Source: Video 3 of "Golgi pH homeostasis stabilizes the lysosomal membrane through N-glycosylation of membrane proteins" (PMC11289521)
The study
The authors use mouse embryonic fibroblasts (MEFs) lacking GPHR, a Golgi pH regulator whose loss was linked in earlier work to a raised Golgi luminal pH, to ask how Golgi pH bears on protein N-glycosylation and on lysosomal membranes.

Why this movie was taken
It is one of four FRAP (fluorescence recovery after photobleaching) movies, covering two Golgi glycosyltransferases in control and GPHR-deficient cells. This one shows a control cell: a Gphr-/- MEF with GPHR-3xFlag put back, stably expressing the sialyltransferase St6gal1 fused to GFP. Single panel, one channel in greyscale; the bright signal is St6gal1-GFP in the Golgi apparatus. An elliptical part of the Golgi was bleached with a single laser pulse. Live confocal imaging, 100x objective, 37°C, one image every 15 s for 7 min; the last frame is labelled 420 sec. The first frame has no time label and may be from before the bleach (unsure). No scale bar is visible in the two frames seen.

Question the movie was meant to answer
How does the St6gal1-GFP signal in the bleached part of the Golgi behave over time, compared with an adjacent unbleached part?

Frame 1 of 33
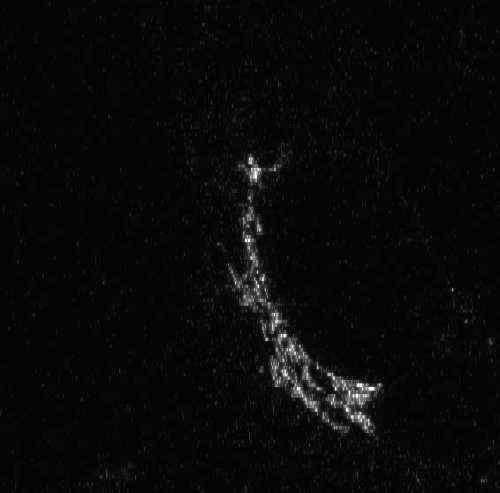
The Golgi ribbon of this fibroblast is carrying St6gal1-GFP along most of its length, and it looks intact. St6gal1 is a membrane-anchored enzyme that, in other work, sits mainly in the trans cisternae and trans-Golgi network, where it caps N-glycans with α2,6-linked sialic acid. Mammalian Golgi stacks are typically joined side to side by membrane tubules, so a resident enzyme can diffuse from one stack to the next, while vesicles also recycle it between cisternae. GPHR, restored in this cell, is thought to help keep the lumen mildly acidic, so this is the control for how freely the enzyme moves at near-normal pH.

Bleaching destroys fluorescence but leaves the enzyme in place, so any return of signal would mainly report unbleached St6gal1-GFP moving in, and a loss next door would point to exchange through connected membrane.

Here the ribbon forms a long arc, probably curving around an unlabelled nucleus, with parallel strands and small gaps at its broad end and a thin neck leading to a small cluster at the other. The signal is uneven, but I see no clear elliptical loss, so this is probably the pre-bleach state. The thin neck suggests membrane continuity without proving it.

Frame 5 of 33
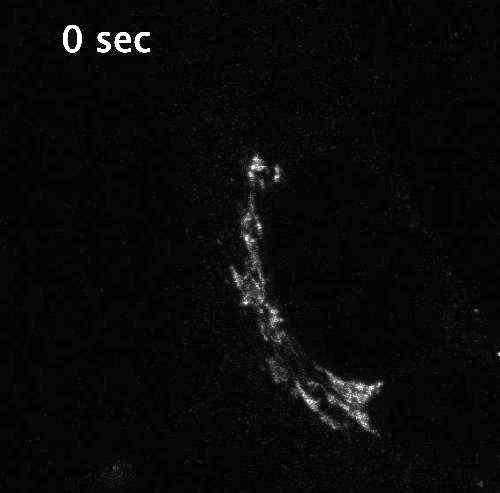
The laser pulse has destroyed the GFP on St6gal1 across the middle of the ribbon, so the labelled enzyme now sits in two pools, the long arm leading to the thin neck and the fanned broad end. The strands that joined them have nearly vanished, while the membranes on either side keep their shape and most of their brightness. That makes a real break in the ribbon unlikely; the enzyme and its cisternae are probably still there, only dark. This also confirms that the first frame was pre-bleach.

The gap is not empty. A dim patch remains along its outer edge, with faint strands along the inner edge. These may be membrane at the margin of the bleached zone, incompletely bleached enzyme, or the first molecules diffusing in, and one time point cannot separate them. Both pools border the gap, so enzyme diffusing along connected cisternae should refill it from its two ends, whereas vesicle delivery could restore it more patchily.

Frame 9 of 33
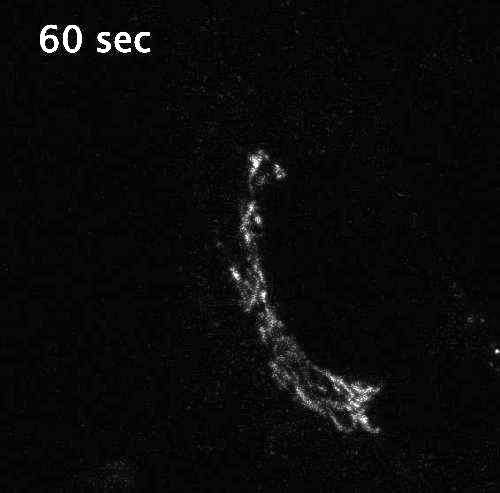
St6gal1-GFP is flowing back into the bleached stretch, so the enzyme in these membranes is mobile and the cisternae there were dark, not broken. Faint signal spreads through the gap by 15 s, and by 30 s dim strands bridge the two bright pools. The core of the gap climbs from about a quarter of its pre-bleach signal at 0 s to about 40% at 15 s, then more slowly to about half at 60 s, so this stretch is still dimmer than its flanks.

The filling is diffuse and follows strands, with no bright carriers seen arriving. That favours diffusion of the membrane-anchored enzyme through connected cisternae, although vesicles too small or dim to resolve could contribute. Images 15 s apart are too coarse to show fronts entering from each end.

The broad end, a solid bright patch at 0 s, now looks more net-like, but its total signal and the brightness of its membranes are almost unchanged. Its membranes have reshaped rather than visibly lost enzyme. A donation need not show: the gain in the gap is only a few percent of the label held outside it. The small cluster beyond the thin neck shows no clear loss either, perhaps because the neck limits exchange or it lies too far away.

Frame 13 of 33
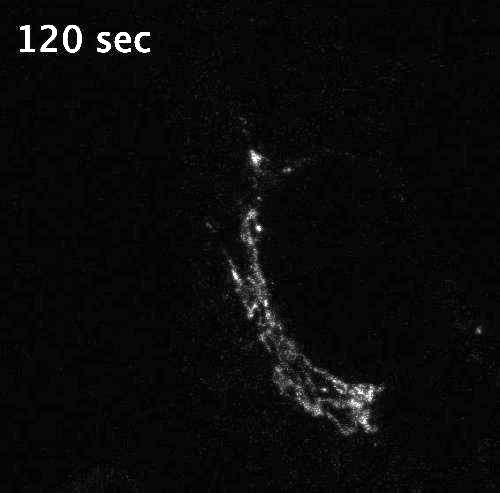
St6gal1-GFP has now spread through the bleached stretch, and further gain is small: from 75 to 120 s its signal stays at about half the pre-bleach level, and its strands are clearly dimmer than both the long arm and the broad end. Refilling therefore slows well before the stretch matches its flanks. The pulse permanently removed part of the fluorescent pool, but that alone would dim the whole connected ribbon alike. A slower-moving fraction or poorer links into some cisternae could hold this stretch back, and by intensity alone these cannot be separated.

Meanwhile the Golgi is remodelling at its edges. The faint strand of the neck, a stub at 60 s, is lost from view by about 90 s, leaving a single dot between the ribbon and the small cluster. The side branch of the long arm, blunt at 60 s, tapers into a thin outward extension by 105 s. Beyond the neck, one lobe of the cluster draws out into a faint strand at 105 to 120 s and dims. These are probably membrane tubules pulled along microtubules by motors, carrying some enzyme with them, though drift out of focus could add to the dimming and hide a thin neck. Brightness there is therefore a poor measure of exchange with the bleached zone.

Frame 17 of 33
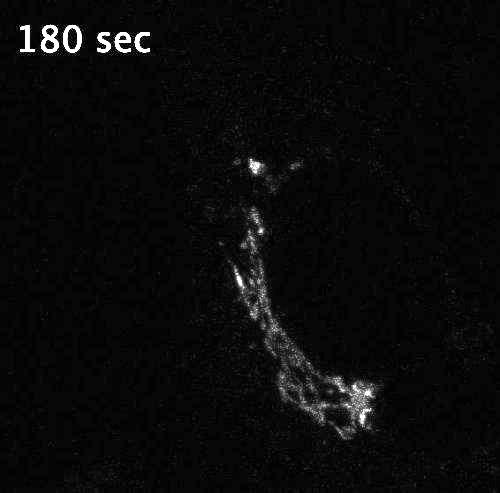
St6gal1-GFP is not yet evenly shared along the ribbon. The bleached stretch, whose strands outshone the long arm before the pulse, now carries only about three quarters of the arm's brightness and a little over half of its own earlier signal. From 120 to 180 s it fills little further and draws into a more compact, continuous band, so the small gain there could come from membrane packing closer together as much as from enzyme arriving.

The broad end stays brighter at its tip while its strands open into clearer loops. The side branch keeps a bright, spindle-shaped segment from 135 s on. Enzyme that diffuses freely need not look uniform: these spots probably hold more stacked or edge-on membrane, although poor connection to the ribbon could also preserve them.

The small dots along the neck fade after 150 s, while the cluster beyond remains bright. This fits weak or no exchange across the neck, though a thin tubule could be too dim or out of focus. The ribbon itself stays joined as it reshapes.

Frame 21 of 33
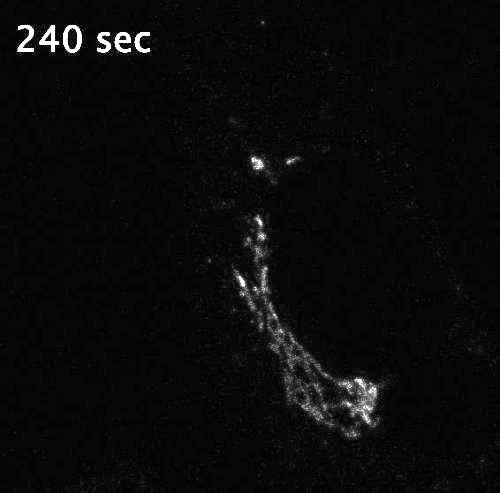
St6gal1-GFP has paused rather than finished mixing: from 180 to 240 s the refilled middle of the ribbon gains no clear brightness and stays a little over half its pre-bleach level, still closer to the long arm than to the brighter tip of the broad end. The pulse removed about a fifth of the whole Golgi's signal, so full mixing of labelled and bleached copies should bring every part to roughly four fifths. The middle is well short of that and its flanks have lost little, so a slower-moving fraction or poorly linked cisternae probably remain.

What changes now is membrane shape. The middle band loosens into separate strands, with a thin, straight one along the inner edge by 240 s, while the tip of the broad end gathers into a compact knot. The long arm becomes beaded toward the neck, and its side branch stands farther apart. Motor pulling and membrane tension probably drive this; the beads may be stacks joined by tubules too thin to see, so they need not mean fragmentation.

Beyond the neck, a faint spot becomes a compact, bright rod from 210 s. Membrane condensing or moving into focus explains this as readily as enzyme arriving, since no signal is seen crossing the gap.

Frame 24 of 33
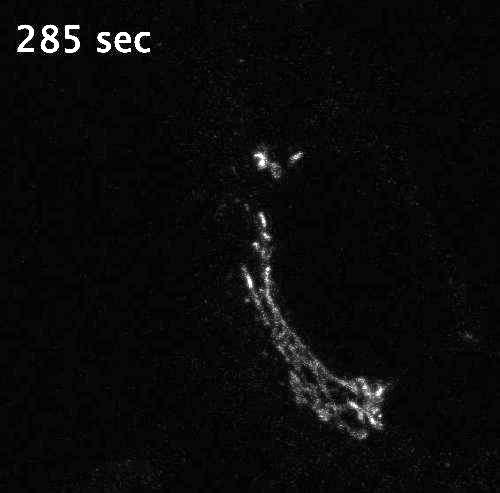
St6gal1-GFP signal begins to rise again in the once-bleached middle, from a little over half its pre-bleach level at 240 s to just over 60% by 285 s, while the long arm hardly changes. A slow second phase of enzyme exchange could do this, but the middle is also shifting toward the broad end, so its membranes packing together could add to it. The contrast with the broad end shrinks as the compact knot there loosens into separate bright strands around a widening unlabelled space; enzyme spread over more open membrane would look dimmer, so this need not mean donation to the middle.

The side branch swings back toward the long arm, and by 285 s the two run side by side into the middle band. Its earlier separation was therefore reversible, which fits a flexible membrane network pulled by motors and held by tethers better than a piece breaking away. The arm stays beaded near the neck.

Beyond the neck, a dim lobe becomes clearer between the two bright bodies at 285 s. With no signal seen crossing from the ribbon, membrane gathering or coming into focus probably explains it.

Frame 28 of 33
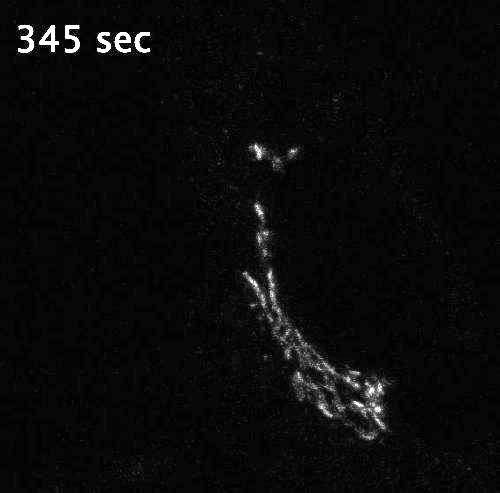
St6gal1-GFP keeps rising slowly in the once-bleached middle, from just over 60% of its pre-bleach level at 285 s to about 70% by 345 s, and its strands come close to the brightness of the long arm. Whole-Golgi signal does not rise over this interval, so better focus overall does not explain the gain. A slow, late-arriving pool of enzyme is one reading, as if some cisternae in this stretch are linked to the rest by few or narrow routes; membrane gathering in the middle could produce part of it.

The membranes carrying the enzyme keep rearranging. In the broad end, the network opens into more distinct strands and loops, and the inner strand leading to its tip becomes beaded by 315 s. In the side branch, the bright spindle gives way to a longer bright stretch by 330 s, probably as membrane lengthens or turns within the focal plane.

Toward the neck, the beads realign into a narrow chain and the dim gap between them and the long arm becomes clearer. The chain's far end and the cluster beyond shift slightly away from the ribbon, as if pulled together, probably by motors or a shared tether. A thin tubule could still span the gap, so separation is not shown.

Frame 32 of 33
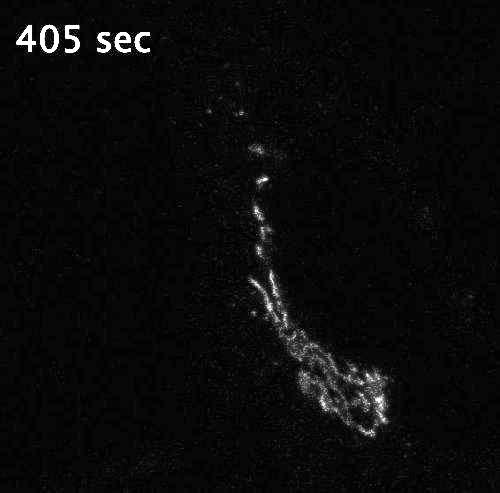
St6gal1-GFP levels off in the once-bleached middle from 345 to 405 s, at roughly 70% of its pre-bleach signal, near the four fifths expected if labelled and bleached enzyme mix fully. Its band opens into a looser mesh of loops from 375 s. In the broad end, the compact bright segments still present at 375 s give way to a finer, more even network around a clear space. The contrast with the middle shrinks again, but membrane unfolding or turning in the focal plane explains this as well as enzyme exchange does.

The clearest event lies beyond the neck. The cluster's lobes draw together by 375 s, then dim, with a short strand on the ribbon-facing side at 390 s. By 405 s only a faint patch remains there, and a compact bright body sits in the gap just ahead of the beaded chain, holding about half of the signal the cluster has lost. Part of the cluster has probably moved toward the ribbon, perhaps pulled by dynein, though membrane entering focus could look the same. Either way, the gap can hold enzyme-bearing membrane; fusion or continuity with the chain is not shown.

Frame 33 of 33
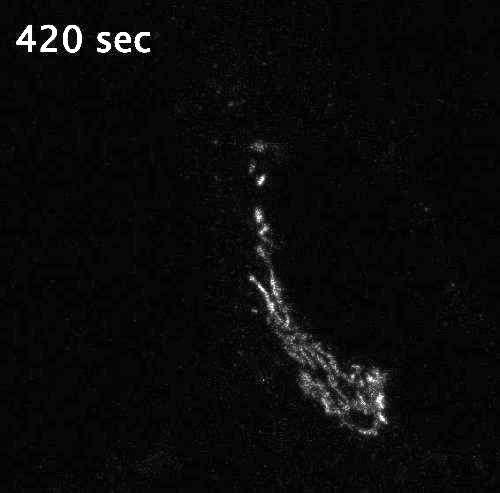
St6gal1-GFP ends the recording level: the once-bleached middle gains no clear signal from 405 to 420 s, while its loops draw into roughly parallel strands running toward the broad end. The membrane therefore changes shape within 15 s without a matching change in enzyme signal.

The long arm's tip now tapers into a faint strand reaching almost to the nearest bead of the chain. This supports the earlier guess that tubules too thin or out of focus to see can link the beads to the ribbon, though touching is not proof of a shared lumen. The compact body beyond the chain stays in place and turns, with a fainter spot behind it, and does not visibly join.

Overall, a little under half of the recovery came within the first minute, as expected for a mobile enzyme diffusing through connected cisternae; after a pause the rest returned slowly after about 240 s, leaving the middle at about three quarters of its pre-bleach signal. Whether Golgi pH alters that mobility needs averaged curves from many cells, including GPHR-deficient ones.

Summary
St6gal1-GFP, a membrane-anchored sialyltransferase, marks a Golgi ribbon whose stacks are, in other cells, joined by membrane tubules (PMC9263219). Before the bleach the ribbon formed a long arc with a broad, multi-stranded end and a thin neck leading to a small cluster. At 0 s the pulse darkened its middle to about a quarter of its signal, leaving labelled enzyme on both sides. Faint signal spread through the gap by 15 s and dim strands bridged it by 30 s; the middle reached about half its pre-bleach level by 60 s, then changed little until about 240 s. The quick, diffuse return along strands, without visible carriers, favours enzyme diffusing through connected cisternae, though unresolved vesicles may contribute. From about 240 to 345 s the middle rose slowly to about 70%, ending near three quarters. Meanwhile the membranes kept reshaping: the middle loosened into strands, the broad end condensed and reopened, the neck strand was lost from view by 90 s and the arm beside it became beaded. From 375 to 405 s the cluster beyond largely disappeared from its old place.

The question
St6gal1-GFP returns to the bleached stretch in two steps, a fast one within the first minute (frames 5 to 9) and a slow one after about 240 s (frames 21 to 28), separated by a near-plateau. The stretch ends at about three quarters of its pre-bleach signal, close to the long arm but dimmer than the tip of the broad end. The adjacent broad end shows no measurable loss by 60 s and falls only about 7% by the end, so its donation of enzyme is plausible but not shown. The movie answers the question largely for this one cell: recovery and mobility are clear, while membrane movement makes the slow step and any mobile fraction uncertain. In the companion movie of one GPHR-deficient cell the bleached stretch stays visibly dim for minutes, but its Golgi is smaller and more broken up, so two cells cannot show whether pH matters; averaged curves are needed.

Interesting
1. Recovery paused at about half, then resumed. Some cisternae of the middle may be linked to the rest by few or transient routes, so that reshaping reopens exchange. The late rise is fairly sure, its cause is not, since membrane packing together would also brighten the stretch. A second, unbleached membrane marker to normalise the signal, with faster 3D imaging, would separate these.

2. The cluster beyond the neck showed no clear loss during the first minute of refilling, the neck strand then vanished, and a compact body appeared between cluster and beads by 405 s as the cluster faded. The cluster may exchange enzyme poorly with the ribbon and later move toward it, perhaps by dynein, to rejoin. Confidence is low, because distance or focus could mimic both and no joining was seen. Repeated bleaching of the ribbon (FLIP) and fast z-stacks with labelled microtubules, with and without dynein inhibition, would test it.

3. The side branch kept a bright segment from about 60 to 330 s while the bleached middle beyond it refilled. It could be stacked or edge-on membrane, or a place where enzyme is retained. The segment's persistence is fairly sure, its cause is not. Local bleaching of the segment, or correlative electron microscopy, would separate these.

